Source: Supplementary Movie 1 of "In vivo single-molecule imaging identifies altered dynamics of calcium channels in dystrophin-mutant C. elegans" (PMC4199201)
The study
The authors fuse membrane proteins to a dark, incomplete split-GFP and inject worms with M3, a small synthetic peptide that supplies the missing GFP strand, so that the tagged proteins can be imaged and tracked in living adult C. elegans, both normal and dystrophin-mutant.

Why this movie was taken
It illustrates the delivery method. M3 peptide solution is injected into the pseudocoelomic cavity, the fluid-filled body cavity, of a live adult worm. Per the methods, worms are stuck to a dried 2% agarose pad under mineral oil and injected in the head region through a fine capillary, in three to five steps of 0.3 s, with a few hundred femtolitres. The movie is cited with a strain carrying CD4-split-GFP in muscle, but the strain, peptide version and concentration used here are not stated. Single greyscale panel, apparently transmitted light; no fluorescent marker is mentioned. No clock, frame interval or scale is given.

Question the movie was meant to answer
How is the injection done, and what is seen in the worm's body during it?

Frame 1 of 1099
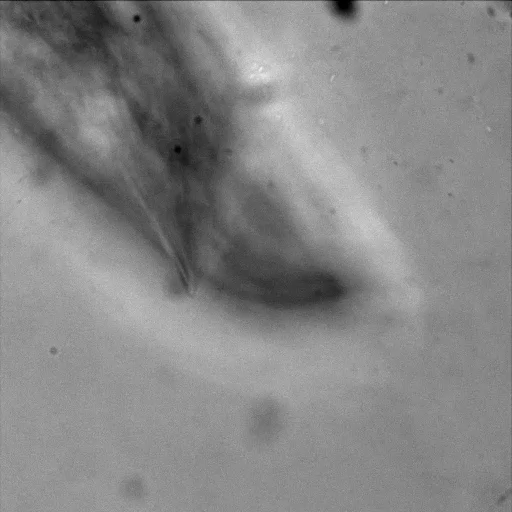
The subject is the head region of a live adult C. elegans, a pressurised tube of cuticle, hypodermis and body-wall muscle surrounding the pharynx and intestine. Between body wall and gut lies the pseudocoelom, a fluid-filled cavity that acts as a hydrostatic skeleton. With no heart or vessels, the worm relies on this fluid, stirred by body and pharyngeal movement, to carry solutes to its tissues. That makes it a delivery route: M3 released here should reach the outer faces of muscle cells and complete the dark split-GFP without having to cross the cuticle. The experiment tests whether a fine capillary can enter this cavity and add fluid without wrecking the animal.

At this moment the animal appears to be at rest, with no sign of expelled fluid, although one frame cannot establish stillness. The body tapers to a blunt end, probably the head, but blur hides the pharynx and separate muscle layers. A thin, straight, paired line narrowing to a point near the body margin is probably the capillary tip; whether it has pierced the cuticle or only overlies it is unclear. Contrast comes from transmitted light, so neither peptide nor GFP completion can be seen, only tissue displacement or flow.

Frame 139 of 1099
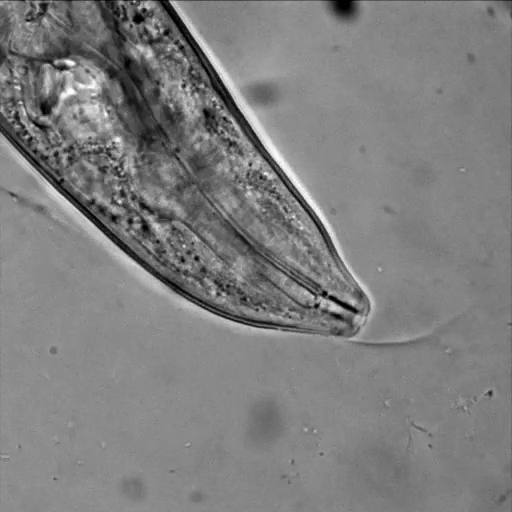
The worm is alive and only partly immobilised: its nose bends to one side, swings back, then shortens and extends slightly, which corrects my earlier impression of rest. Such bends come from alternating contraction of head body-wall muscles, working against the pressurised pseudocoelom and elastic cuticle. They are probably ordinary head movements or struggling against the agarose, since no injection is visible.

Refocusing onto the worm, rather than any tissue change, now reveals the mouth cavity with its thick cuticular walls, opening into the pharyngeal lumen that runs back along the head. Granules, probably lipid or other storage bodies, pack the tissue flanking the pharynx. The narrow pseudocoelom lies between these layers but cannot be picked out here. The capillary was sharp while the animal was blurred, so it was probably held above the worm, not inside it. The visible cuticle is continuous, with no dent, bulge or leak, suggesting an intact, pressurised animal before delivery.

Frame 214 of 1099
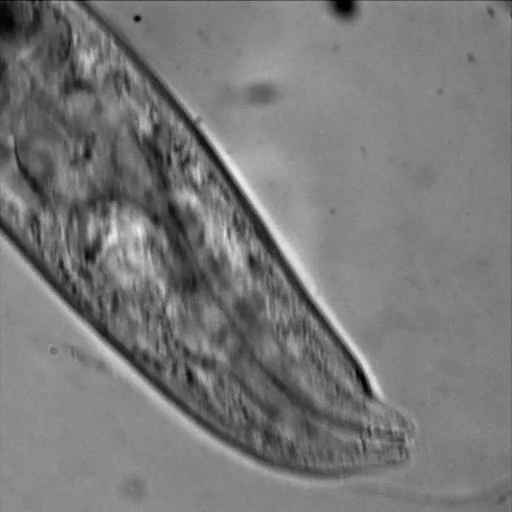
The worm is still swinging its head, now more widely, which shows its neuromuscular system is intact and the nose is not glued down. The nose bends to one side, lifts out of the focal plane, curls back hard to the first side, then ends bent the opposite way. Head muscles in C. elegans are controlled separately enough for such three-dimensional searching, and here it is probably exploration or struggle against the pad. During each bend, muscle probably shortens on the inner side while pseudocoelomic pressure and cuticle resist collapse, so the body keeps its girth.

The final large shift of the whole head is probably the operator moving the stage, not crawling, because marks outside the worm travel with it and the granules are streaked by motion.

Before that blur, fine striations across the pharynx suggest its radial muscle filaments, but no clear pumping cycle can be followed. No inserted capillary, swelling or leak is visible, so delivery has apparently not begun.

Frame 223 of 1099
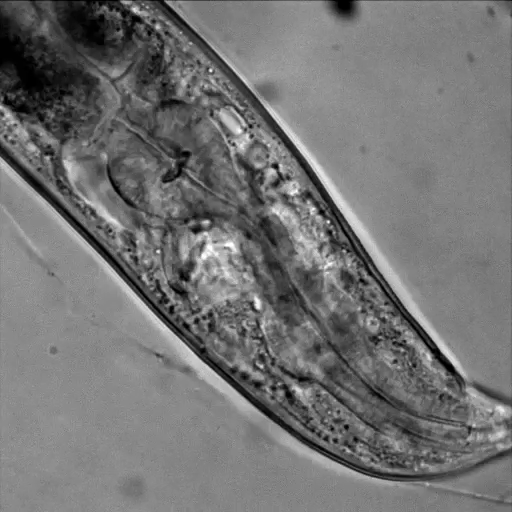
The worm has paused its head swings and holds a gentle bend, and at rest its feeding tract can be read. The pharynx runs back from the mouth and narrows into an isthmus. It then swells into the terminal bulb, where the dark cuticular grinder plates sit on the thin line of a closed lumen. Behind the bulb, the valve leads into the granule-rich intestine. The grinder shows no clear stroke and the lumen does not open, so the pharynx is probably not pumping; feeding is commonly suppressed in restrained worms without food.

Clear space beside the bulb is probably pseudocoelom, the compartment that M3 must reach. The body wall is slightly wavy on the inner side of the bend, probably where contracted muscle compresses the cuticle.

The sudden jump is another stage move, because grinder, gut and outside filament travel together. Granules keep their arrangement, with no flow, swelling or leak, so injection is not yet evident. The nose has now partly left view, so capillary contact there cannot be judged.

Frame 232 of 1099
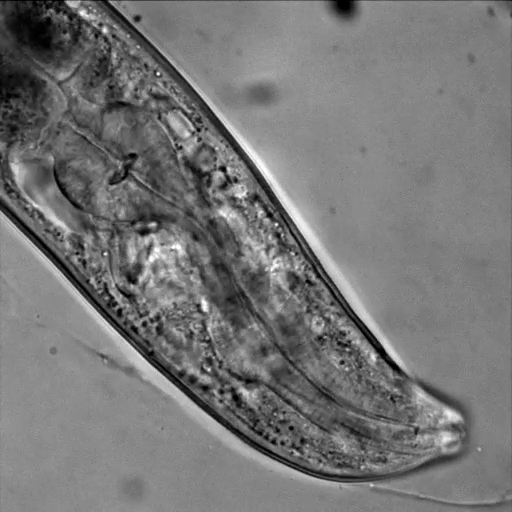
The worm stays quiet and keeps the same gentle head bend, so its body-wall muscles are probably holding a steady posture. Mouth, pharynx, grinder and gut all shift together with the filaments outside the body, so this is another stage move and not locomotion. The move brings the whole nose back into view, though out of focus: no capillary touches it, which settles the contact question left open earlier, but the lips and mouth opening cannot be read.

The grinder plates keep essentially the same posture and the pharyngeal lumen stays a thin line, which supports the idea that pumping is suppressed, although a brief stroke during the motion blur could be missed. The clear pocket beside the terminal bulb keeps its outline and the neighbouring granules hold their arrangement, so no fluid is visibly entering. I called that pocket pseudocoelom, but without a label it could also be part of the excretory system, which lies near this bulb in C. elegans.

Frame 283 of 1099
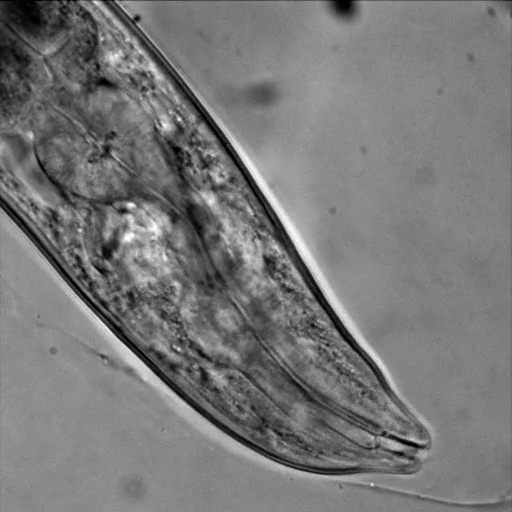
The worm ends its pause with a head movement of its own. The outside filament stays fixed this time, so the stage is not moving. The nose first swings over and drops into the focal plane, probably as head muscles on different sides change tone. Grinder, valve, gut and nose then slide tailward together. Nose-to-grinder length barely changes, so the head is not shortening; it is probably being pulled back by a brief reversal or by contraction of body muscle out of view.

With the nose in focus, the thick-walled mouth cavity runs to the lips and appears open at its tip. The pharyngeal lumen behind it remains a thin line. The grinder now looks fragmented, but the surrounding tissue also changed focus, so tilt or rolling explains this better than a feeding stroke. No capillary, local swelling or leak is visible, so injection has still not visibly begun.

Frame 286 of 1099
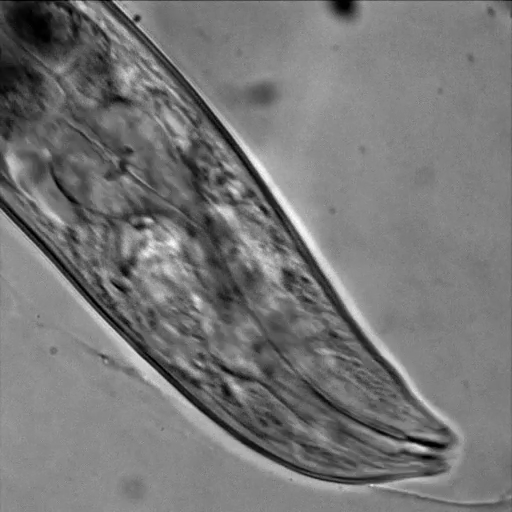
The worm reverses the backward slide and pushes its head forward again. Nose, grinder and the pharynx–intestine junction all advance while the outside filament and debris stay fixed, so the animal itself moves. Most of the advance is finished one frame later and the new position is then held. Nose-to-grinder distance hardly changes, so the head is carried forward rather than stretched, probably by body muscles out of view or by elastic recoil as an earlier contraction relaxes. The body slides along its own axis, which is why its edges barely shift while the internal organs do. The nose also swings slightly to one side.

Granules are streaked lengthwise, consistent with motion blur and not with injected fluid. The bulb's outline fades, and the clear pocket beside it looks brighter and more extensive, but movement, rolling or focus could explain both. The mouth cavity remains open, while the pharyngeal lumen stays thin, with no clear feeding stroke. No capillary, swelling or leak marks delivery yet.

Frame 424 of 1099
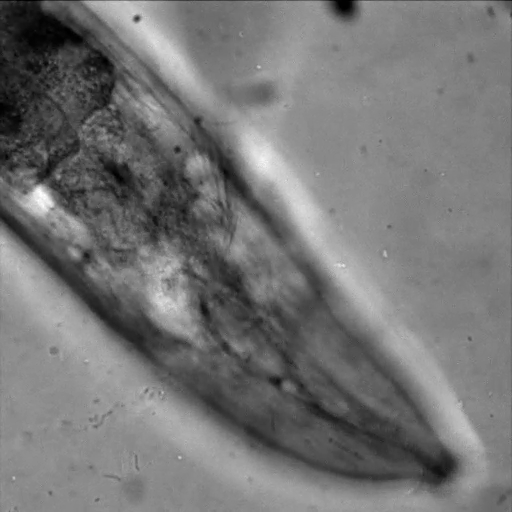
The worm makes one more full head swing, then is met by the capillary at its flank. The nose bends to the opposite side while the grinder slides tailward, and both then return, as expected of head and body muscles contracting and relaxing. The grinder, closed lumen and clear pocket stay recognisable throughout, so the brighter pocket I noted last time was not injected fluid.

The focus then rises above the pharynx, where the broad shadow outside the flank sharpens into a dark wedge. It ends in fine paired lines that taper to a point over the body, just ahead of the terminal bulb, so this is probably the capillary tip lying on or pressing on the worm's upper surface. As focus comes down a little, the lines persist but curve, so some may be folds of stiff cuticle buckling under the tip against pseudocoelomic pressure; whether the wall has been pierced is unclear. A faint band leading to this flank was present earlier, so the capillary may have been nearby, out of focus.

The dark gut now seems to reach farther forward, but the new focal plane could explain this. No jet, swelling or leak yet shows delivery.

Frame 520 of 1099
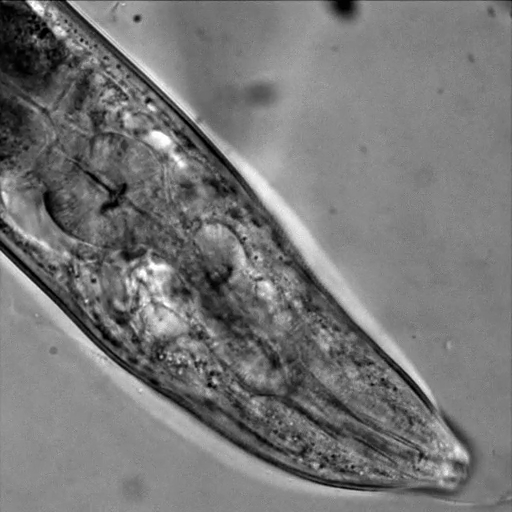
The worm makes one more brief nose bend and straightens, while the approach at its flank still shows no visible delivery. At higher focus the paired lines ahead of the terminal bulb become darker and converge to a point over the body, which supports the reading that they are the capillary's tapered tip.

Once focus drops to the pharynx, the flank's outline is smooth and unbroken and the tip itself is not in this plane, though the faint band outside remains. Where the lines had ended, however, a rounded clear patch with a dark lower rim now lies over the isthmus. At first it is an arc; late on, the rim gathers to a dark point. It is probably tissue or body wall pressed down from above, an early sign that the tip is indenting the worm, although it could be a cell brought into focus. A shallow puncture cannot be excluded. The dark gut again sits behind the bulb, so its apparent forward shift was a focal effect.

Radial striations in the bulb probably mark the muscle filaments that would work the grinder. The grinder and lumen show no clear stroke. The clear crescent beside the bulb, probably pseudocoelom, keeps its width, with no swelling or streaming. Later the nose tip tilts out of focus, another small head movement.

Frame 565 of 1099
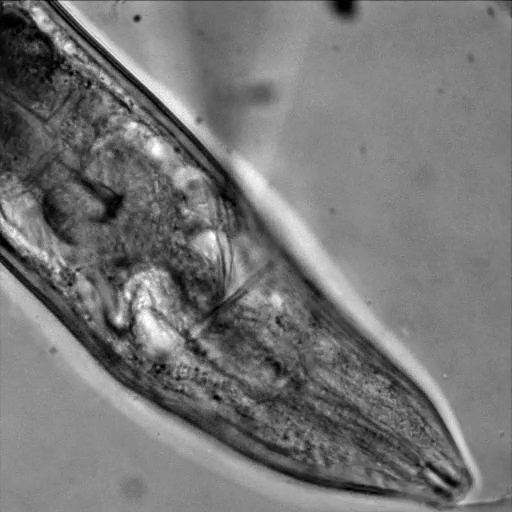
The worm's cuticle is probably now being indented by the capillary over the narrow isthmus, just forward of the terminal bulb. From the dark point under the clear patch, fine lines spread and then lengthen. One runs almost straight across the body axis towards the near flank and does not follow the shaft's direction, so it is probably a crease in the cuticle. The others form a curved pair that continues the out-of-focus shaft outside and lies where the tapered tip was seen at higher focus, so they are probably the capillary walls or the dent wall moulded against them. A stiff, pressurised cuticle should fold like this before yielding, but puncture cannot be confirmed.

Meanwhile the head curls towards the capillary side, then swings progressively to the opposite side. This could be a touch response, but similar swings preceded contact. The clear crescent beside the bulb does not obviously widen, and the changed grinder and bright tissue are explained by focus or slight tilt. No swelling, streaming or leak yet shows peptide solution entering.

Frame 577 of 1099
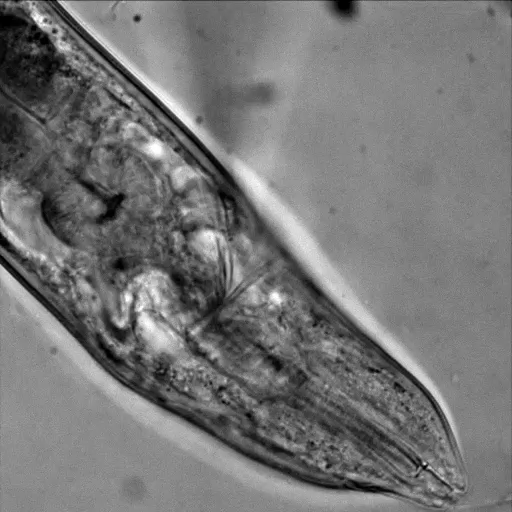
The capillary is probably pressing deeper over the isthmus, but the worm shows no sign yet of receiving fluid. When focus drops to the mid-plane of the terminal bulb, a dark crease still meets the isthmus region, where at the last comparable focus this flank was smooth. The body wall may therefore now be dented down to pharynx level, or pierced; these views cannot separate the two. Back at the higher focus, several folds gather at that point instead of mainly one line, consistent with greater strain in the stiff cuticle, although slight focus differences contribute.

A bright, round, dark-rimmed body lies just ahead of the crease. A bright patch was already there, so it is more likely a vacuole or an optical effect of the dent than an injected droplet.

The bulb shows fine radial muscle striations around the grinder. The grinder's altered shape reverses with focus, so no feeding stroke is evident. The nose swings slightly away from the capillary side and partly returns, while the clear crescent beside the bulb keeps its width.

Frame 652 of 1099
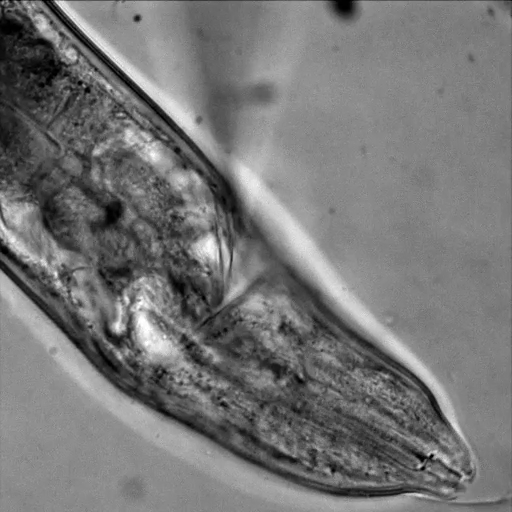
The worm curls its nose strongly towards the capillary side, then largely uncurls and holds still, while the indentation beside the isthmus stays in place. The cuticle wrinkles on the inner side of the curl, as expected when head muscles there shorten against a stiff, pressurised wall. Because the fold keeps its position while the nose swings, the flank is probably pinned by the capillary, whose blurred shaft points to it.

The flank now seems pushed in as a funnel: two fold walls enclose a clear wedge that narrows towards the isthmus. This supports a dent reaching pharynx level, although slight focus change sharpens it, and puncture remains unproven.

The bright bodies near the fold neither grow nor spread, and the clear crescent beside the bulb does not widen, so no peptide delivery is visible. The grinder looks more compact and then holds that shape, which fits tilt or focus better than repeated pumping.

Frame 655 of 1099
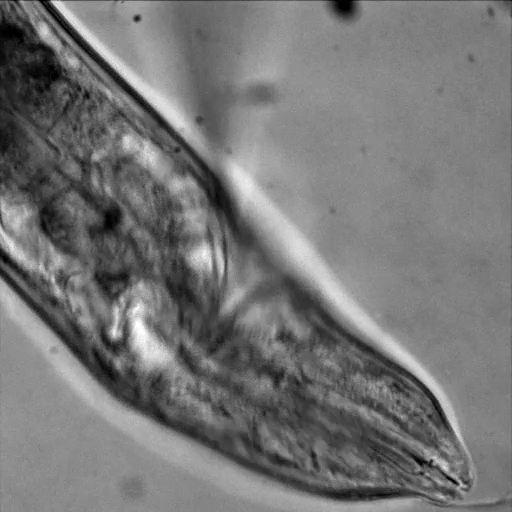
The worm's head tissue is probably being pushed again by the capillary. Fine structures around the isthmus smear along the capillary's line of approach, while debris outside stays sharp, so tissue is moving and the stage is not. The dent's mouth widens slightly as the wall behind it shifts inward and the fold ahead of it moves toward the nose, as expected of a stiff, pressurised wall yielding around a pressed tip. The capillary's blurred shaft also seems to shift a little. The nose swings slightly away from the capillary side, so a push and the worm's own muscle contraction may both contribute.

The sharp crease running inward from the dent is now blurred. This could mean the fold is slipping or the tip has broken through, but motion and tilt alone could hide it. The bright bodies move only slightly and do not clearly enlarge, and the body does not widen behind the dent. The smearing is therefore better read as displaced tissue than as streaming peptide solution, and delivery remains unproven.

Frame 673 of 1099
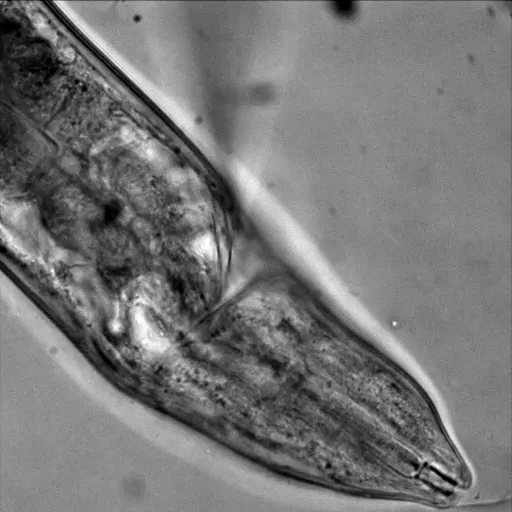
The worm's tissue settles after the push, and its flank remains folded inward to the isthmus. The smearing clears early in this interval, and the sharp crease running in from the dent reappears and then holds. Its earlier loss was therefore mainly motion blur; I can drop it as a hint that the fold had slipped or the tip had broken through. The grinder and the bright patch behind the dent move back slightly toward the capillary side, and the dent's mouth narrows a little. This is probably elastic recoil of pressurised tissue, or a slight easing of the capillary.

The nose swings away from the capillary side, pauses, then swings back while the crease stays put. Head muscles are still working ahead of a pinned flank. The mouth cavity's thick cuticular walls come into focus, but the pharyngeal lumen shows no feeding stroke.

The bright bodies regain compact outlines without growing, and there is no streaming or swelling. The wall may still be dented or already pierced, and delivery is still not visible.

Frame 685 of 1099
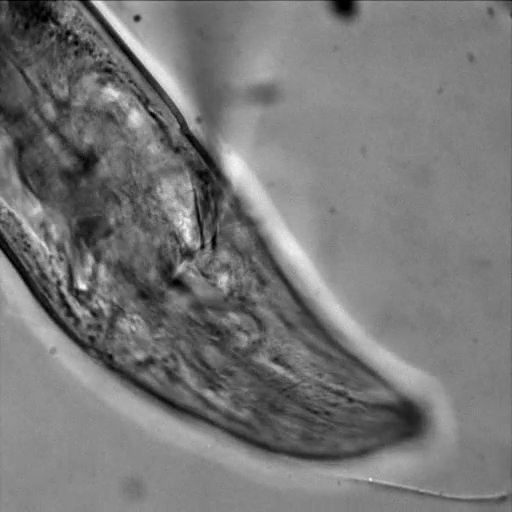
The worm's indented flank gives way abruptly, and this is the most likely moment of puncture. The funnel beside the isthmus is still in place at the start. Then, within two frames, the whole animal jumps out of focus while a filament on the pad stays sharp and in position, so the worm, not the objective, has moved. As the head comes back into focus over the next four frames, the flank is nearly smooth and the clear wedge is gone. A pressurised wall that is no longer being pushed inward springs back like this, either because the tip has broken through or because it has slipped off.

A pair of short, straight dark lines now lies inside the body outline ahead of the terminal bulb. It is in line with the blurred shaft, and body-wall layers are drawn towards its base. These are probably the capillary walls, which favours a tip inside the animal over a slip, although one focal plane cannot prove it. The jump could be the worm's own jerk or a sudden tap or advance by the operator.

Afterwards the nose curls towards the capillary side and drops out of focus, and the grinder slides tailward, probably as head and body muscles pull in a struggle or escape response. A small kink develops in the cuticle behind the entry site. The bright area beside the lines becomes longer and more diffuse, but tilt or focus could do this. With no streaming, swelling or leak, delivery is not yet established.

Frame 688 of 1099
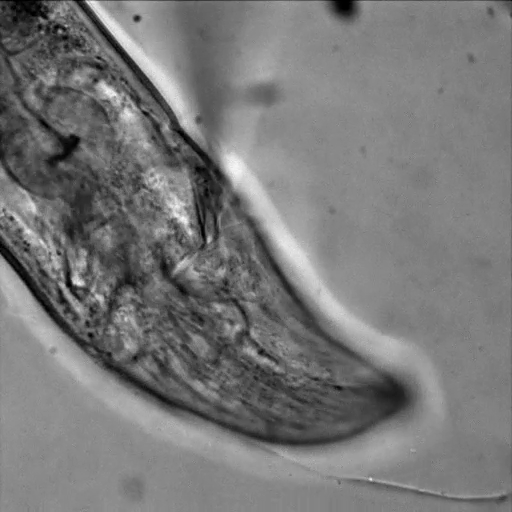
The worm keeps pulling its head back and curling its nose towards the capillary side, extending the struggle or escape response. Nose and grinder slide tailward together while the outside filament and the capillary's blurred shaft stay put. Nose-to-grinder distance hardly changes, so body muscle farther back is probably drawing the head along while head muscles add the bend.

The paired dark lines ahead of the terminal bulb barely move as the pharynx slides past them. Folds of the worm's own wall should travel with the tissue, so this supports reading them as the capillary walls, held inside the animal or at least deep in its flank. The kink farther back deepens slightly, probably where stiff cuticle buckles against the point held by the capillary.

The bulb sharpens, with compact grinder plates and a thin, closed lumen. The filament keeps its focus, so rolling or tilting probably brought the bulb into view; no feeding stroke is evident. The bright area by the tip shows no clear expansion, and there is no streaming or swelling, so delivery remains unproven.

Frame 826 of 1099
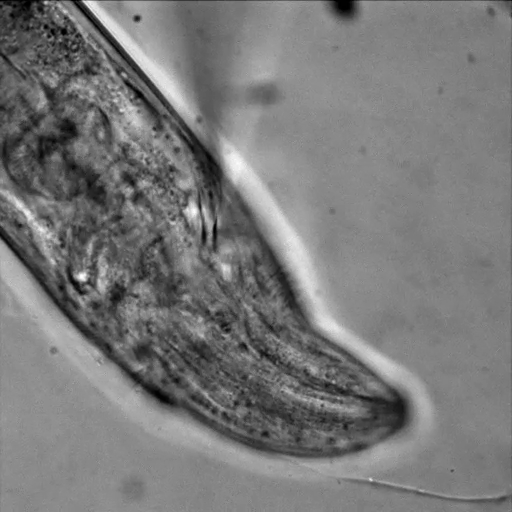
The capillary tip probably sits inside the worm ahead of the terminal bulb, although a very deep dent at pharynx level cannot be excluded. Its two walls become sharp, straight and parallel, continue the blurred shaft's direction, and stay put as tissue shifts around them. Body-wall layers converge on their base, as expected of stiff cuticle drawn inward, while the kink behind smooths out early, so strain there has eased.

The struggle subsides: the head makes small adjustments, then holds a bend, with corners in its outline about halfway to the nose. Late in the interval the whole head is nudged away from the capillary by about 2% of its width, stays there for about twelve frames, and then moves most of the way back. The pad filament and the tip's end do not move, so this is neither a stage move nor an in-plane advance of the capillary. It could be a weak pressure step, a vertical movement of the capillary, or a muscle twitch; the sharp on and off argues against the last.

The grinder forms a cross with the lumen, then becomes diffuse late on; without repeated strokes, tilt or displacement explains this better than feeding. A small bright patch appears just ahead of the tip. It could be fluid, but could equally be displaced tissue or refraction. Without lasting swelling or streaming, peptide delivery remains unconfirmed.

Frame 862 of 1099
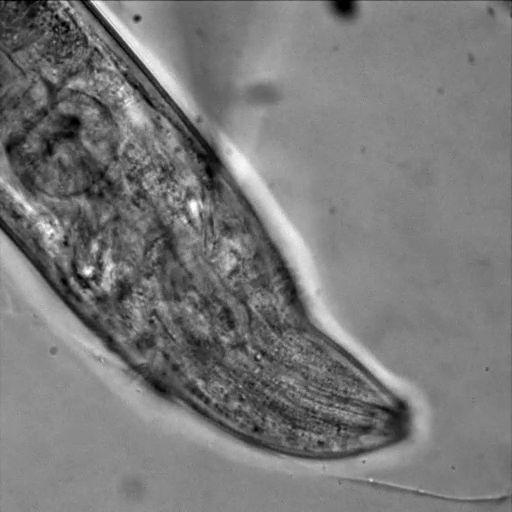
The worm's head is shoved away from the capillary in one step, held, and then springs back. Early on, the terminal bulb and the far flank jump together by about 5% of the body width within two frames, while the near flank, pinned at the entry site, moves only about a quarter as far. The position holds for about ten frames and reverses over the next few. The pad filament stays fixed and sharp and the end of the tip keeps its place, so the stage, focus and an in-plane stab of the capillary do not explain it. This shove has nearly the same length as the smaller one before it and is about twice the size, so I think timed pressure steps from the capillary are likely; a vertical push and release by the operator is the main alternative.

During the hold the capillary walls darken and lengthen and the bright strip beside them enlarges; both fade afterwards, so refraction and displaced tissue explain them as well as peptide solution does. After release the body keeps settling past its earlier position, towards the capillary side, both flanks shifting together behind the entry site without swelling, while the drawn-in body-wall layers relax to a smoother outline.

The bulb outline and grinder sharpen late, consistent with a slight vertical settling of the worm. No tissue streams and no leak is visible, so any fluid ejected here has not demonstrably spread in the pseudocoelom.

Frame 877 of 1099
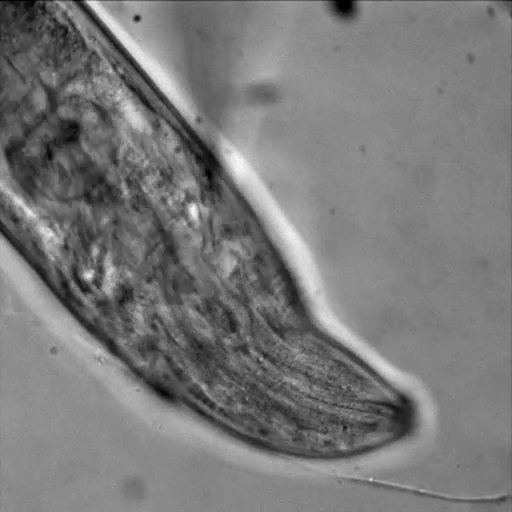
The worm's head goes through another rapid shove, hold and release at the same site, the largest so far. The terminal bulb and far flank jump away from the capillary side by about 7% of the body width, the near flank's layers are drawn inward, and the paired capillary walls become sharp again. This state holds almost unchanged for about twelve frames, then reverses within a frame or two, as expected of a pressurised body springing back. The pad filament stays fixed and in focus and the tip's end keeps its place, so the worm moves around a lodged tip. My suggestion of a withdrawal now looks less likely.

Three such steps have now occurred, each lasting about ten to twelve frames and each larger than the last. Equal length with rising size fits timed pressure steps turned up by the operator, as in the stepwise injections of the methods, better than muscle contraction or a hand-moved capillary, although the movie shows no pressure and has no clock. If fluid leaves the tip, it is not yet spreading: the bright strip shrinks at release, granules return to their places, and body width beside the tip changes by only about 3% and then recovers. The tip may be blocked, or its opening may still lie against tissue and not in open pseudocoelom.

The grinder's banded appearance follows the same cycle, so displacement explains it better than a feeding stroke.

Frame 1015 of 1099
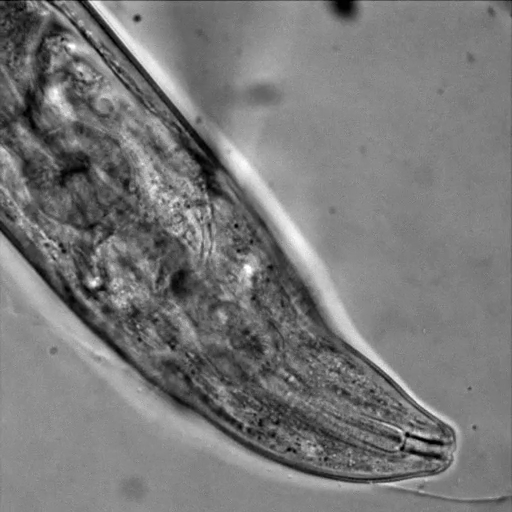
The worm is now probably receiving fluid in its pseudocoelom, the first convincing sign of delivery. For the first half of the interval its internal tissue hardly changes. Then the granular tissue between capillary tip and terminal bulb loosens and rearranges a little. Later a sharp burst of about ten frames follows: smooth, bright streaks run tailward from the tip between bulb and near body wall. The bulb beside them stays comparatively sharp, so this looks like local flow, not whole-body motion blur. The burst lasts as long as the earlier whole-head shoves, which fits the same kind of timed pressure step, now emptying into an open space.

During the burst the cavity along that flank opens, gut and bulb are driven tailward, and a round body beside the gut is exposed, probably a displaced cell or vesicle. The nose moves the other way, so the straight distance from grinder to mouth grows by about 3%, as expected if added volume raises pressure inside a stiff cuticle. When the burst stops, the bulb rebounds and ends noseward of where it began, part of the lengthening remains, and granules regain texture. Straightening of the head and the nose tilting back into focus may contribute.

The capillary walls and the pad filament stay put. Body width at the bulb changes by less than 1%, and no leak is visible. This strongly favours true puncture over a deep dent.

